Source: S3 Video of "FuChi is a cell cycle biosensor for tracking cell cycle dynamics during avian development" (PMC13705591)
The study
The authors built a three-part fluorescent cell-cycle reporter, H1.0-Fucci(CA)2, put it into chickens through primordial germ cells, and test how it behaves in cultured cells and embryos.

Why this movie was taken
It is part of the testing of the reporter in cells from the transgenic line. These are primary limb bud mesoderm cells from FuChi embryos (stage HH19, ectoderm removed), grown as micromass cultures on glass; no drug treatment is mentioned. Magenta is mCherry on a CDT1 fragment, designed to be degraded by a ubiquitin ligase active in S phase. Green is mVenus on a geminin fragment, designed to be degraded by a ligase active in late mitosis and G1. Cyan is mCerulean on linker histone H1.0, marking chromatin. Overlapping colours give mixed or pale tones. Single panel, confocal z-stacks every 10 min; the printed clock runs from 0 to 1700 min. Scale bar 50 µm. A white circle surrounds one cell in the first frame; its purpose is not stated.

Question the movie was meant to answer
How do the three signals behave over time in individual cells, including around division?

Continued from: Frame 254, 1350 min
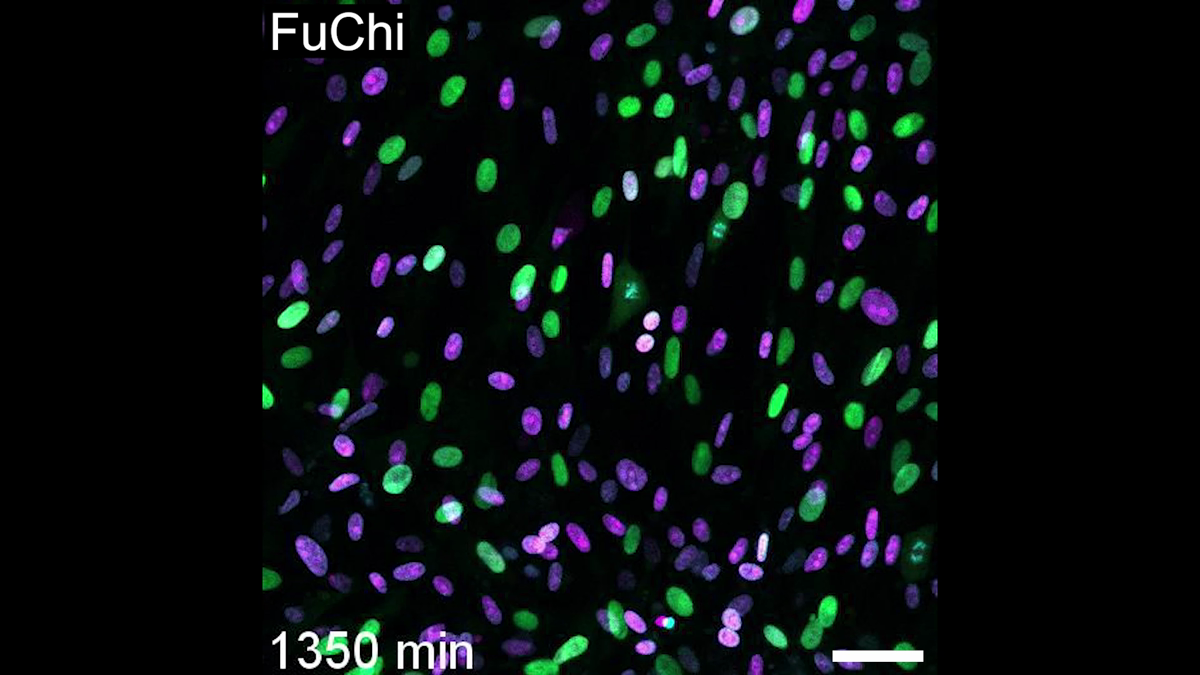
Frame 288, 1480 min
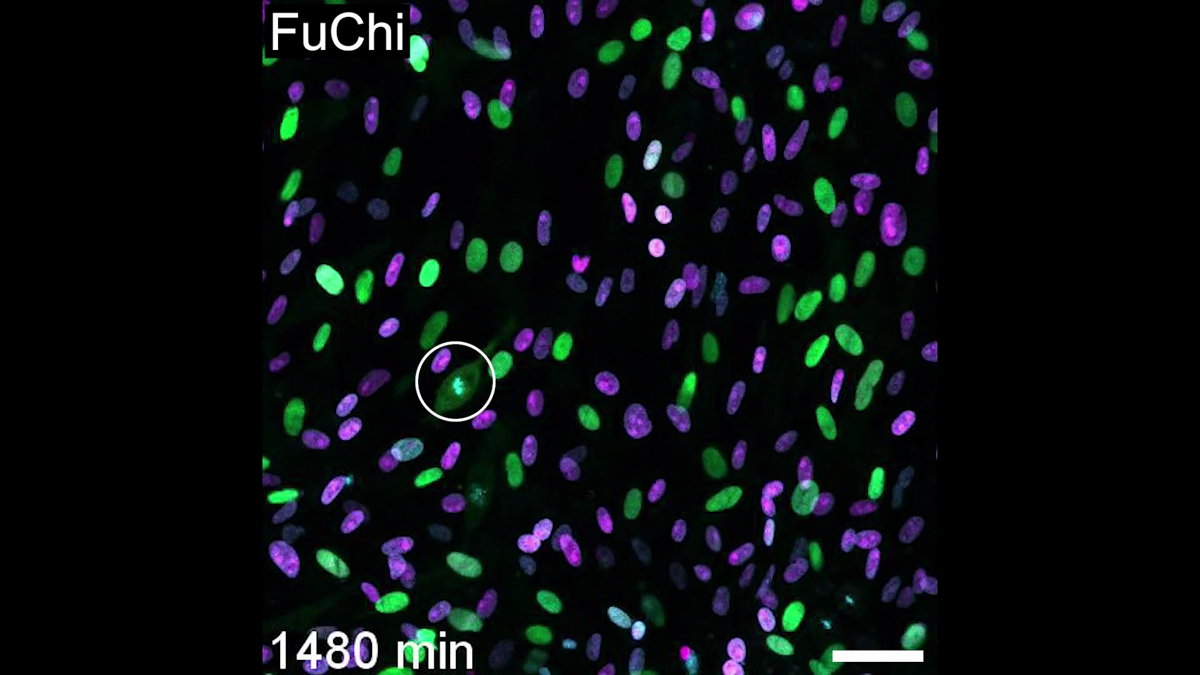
The circled cell was in late G2 at 1440 min: its intact nucleus held abundant geminin and H1.0 without obvious CDT1. By 1480 its envelope has broken down, so geminin fills a tapered cytoplasm around clumped chromosomes. With geminin still present, APC/C is probably not yet fully active. Just below, a second cell has scattered chromosomes in much dimmer geminin, but the nucleus it probably came from was already dim, so a low level alone need not signal destruction; cells also differ in how much they accumulate.

Elsewhere, the central cell with unaligned chromosomes at 1350 has two separated, geminin-free H1.0 masses by 1390. At lower right, another goes from geminin-filled metaphase at 1430 to separated plates with little geminin at 1440, again placing the loss within about 10 min.

The large CDT1-rich nucleus and the pale pair near the centre keep CDT1 throughout, so these cells have not visibly begun S phase, probably through long G1 or arrest.

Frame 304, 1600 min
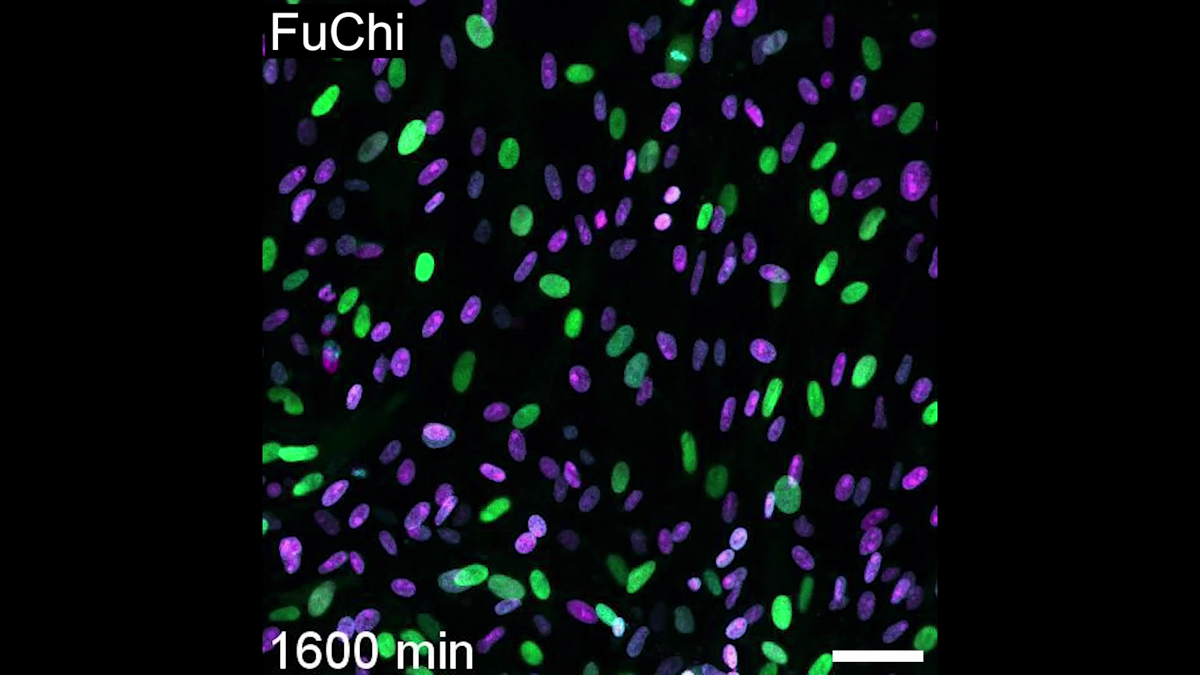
The circled cell and its dimmer neighbour both finished division by 1500 min, each leaving two well-separated, geminin-free H1.0 masses. Despite their different geminin levels they exited together, so the amount of reporter probably does not set mitotic timing.

Three more cells repeat the sequence. Above the circled area, one goes from intact at 1480 to dispersed geminin at 1500 and separated masses by 1520. At the left, a bright cell loses its envelope by 1520, shows a plate in geminin at 1540 and geminin-free masses by 1560. A lower central cell separates between 1560 and 1580. Another, near the top, is now at metaphase with its geminin retained.

S-phase entry is again slower. Near the centre, two CDT1-carrying nuclei switch one after the other: the first is mostly H1.0 by 1520 and the second follows around 1560, with geminin rising in both by 1600. CUL4-DDB1 is probably clearing CDT1 before much geminin has accumulated.

The large CDT1-rich nucleus and the pale pair still do not switch, favouring long G1 or arrest.

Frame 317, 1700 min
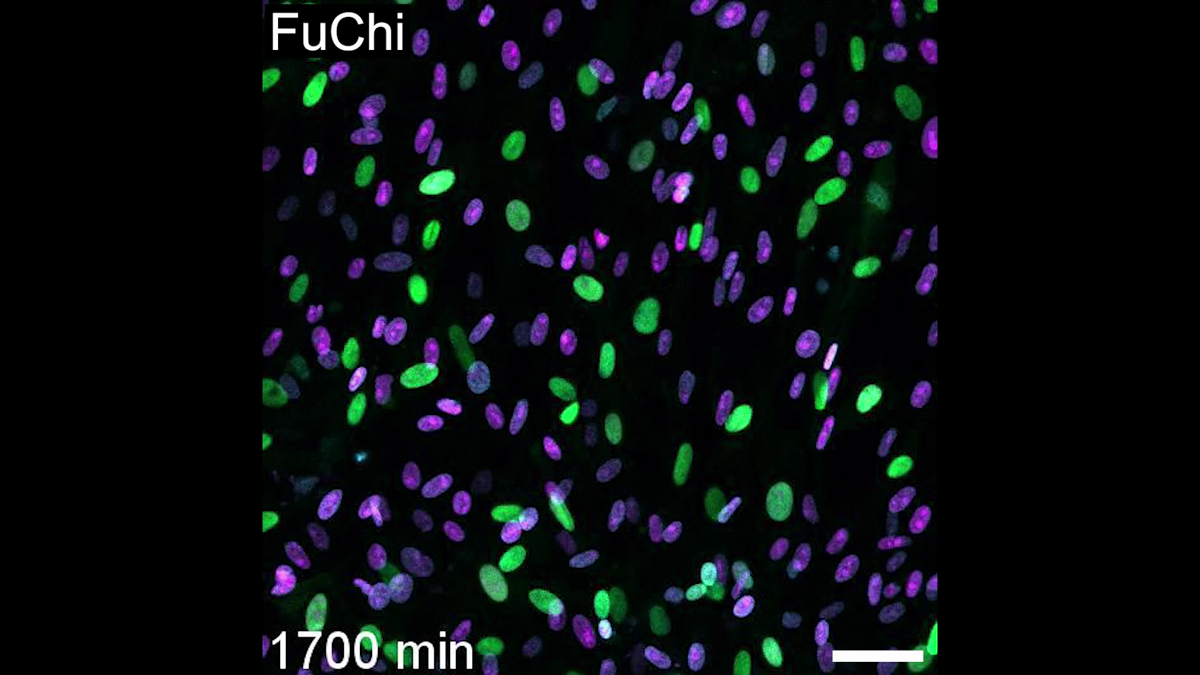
The mesoderm cells end the movie still cycling, but a smaller share is in S, G2 or M than at the start. About 57% of nuclei were clearly geminin-positive in the first 100 min and about 31% in the last, while nuclei in view rose from about 127 to 198. Geminin-rich nuclei stay equally bright, so bleaching does not explain this. Probably G1 is lengthening, or more cells are leaving the cycle, as the layer crowds or starts to differentiate; long imaging could also slow them.

Three more cells repeat the mitotic sequence. A large lower-right nucleus, intact and geminin-rich at 1630 min, has released geminin by 1650, shows a plate in it at 1670 and leaves two separated, geminin-free H1.0 masses by 1680. At upper right, a tapered cell in geminin-filled mitosis at 1670–1680 has produced two such masses by 1700, and a bent nucleus beside it has probably just entered mitosis. A dimmer cell near the top separates between 1650 and 1670, supporting the view that reporter level does not set timing.

At least one of the two central nuclei that recently lost CDT1 is now clearly richer in geminin. The large CDT1-rich nucleus never switched. Nor did the pale pair, which is the pair that touched at the start: its nuclei stayed neighbours for about 28 h, perhaps as arrested sisters or one binucleate cell.

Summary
Limb bud mesoderm cells cycled out of step, so every field held cells in different phases. Two proteolytic switches explain the reporter, though the ligases are inferred from other work. At mitotic entry, the nuclear envelope broke down and geminin filled the cytoplasm around H1.0-marked chromosomes. Geminin then dropped around anaphase, often within 10 min (110–120, 450–460, 1430–1440 min), as expected if APC/C destroys it while releasing sister chromatids. CDT1 in the cell body did not fall with it, and was nuclear about 20 min after separation, marking G1. S-phase entry was slower: CDT1 faded over tens of minutes, probably through CUL4-DDB1, before or while geminin accumulated (80–160, 120–200, 1520–1600 min). Mitosis usually fitted within about 40 min, but some cells took an hour or more. The layer retracted locally at 1050–1070 min and had begun respreading by 1110, while division continued. Nuclei in view rose from about 127 to 198, while the geminin-positive share fell from about 57% to 31%, so the population drifted toward G1.

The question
The movie answers clearly for mitosis and partly for the whole cycle. Geminin persists through metaphase (0 min), is dim in anaphase (730 min) and is absent from daughters, while H1.0 marks chromatin throughout. The cell circled at 200 min shows intact nucleus, metaphase and geminin-free daughters at 200–230 min, with nuclear CDT1 level by about 250. G1-to-S exchange is visible but less sharp (120–200, 1240–1350 min). CDT1 is present before division in several cells: directly at 80–100, 490 and 830 min, and as a haze once geminin goes (40, 190, 440, 600, 870 min). When it returns in G2 is not resolved, because bright geminin and H1.0 hide it, and nuclear compaction before mitosis exaggerates it. Migration and crowding prevented me from following any cell from one division to the next.

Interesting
1. Daughters may inherit CDT1. After the 870 min division, nuclear CDT1 reached about nine-tenths of the mother's within 40 min and then levelled off; other daughters also plateaued early. A surviving pool could make a cell read as G1 almost at once. Moderate confidence. Photoconvertible CDT1, or blocking translation after anaphase, would test it.

2. A large CDT1-rich nucleus and a pair of small pale nuclei never switched in about 28 h. In cultured human endothelial cells with a similar sensor the whole cycle takes about 16 h [PMC11564245], so arrest or exit is likely here. The large nucleus, nearly three times the median area, may be polyploid or senescent. Confident of the stable signal, low on cause. DNA content, EdU, p21 and lineage markers would distinguish these.

3. Mitosis sometimes went wrong or slowly. One cell split its chromatin into three masses at 20 min, leaving four unequal nuclei, and geminin was held for 70–100 min in others (870–940, 900–1000 min). Extra centrosomes, slow attachment or light damage could do this. Confident of the events, unsure why. Spindle and centrosome imaging, brief MPS1 inhibition and lower light exposure would test it.

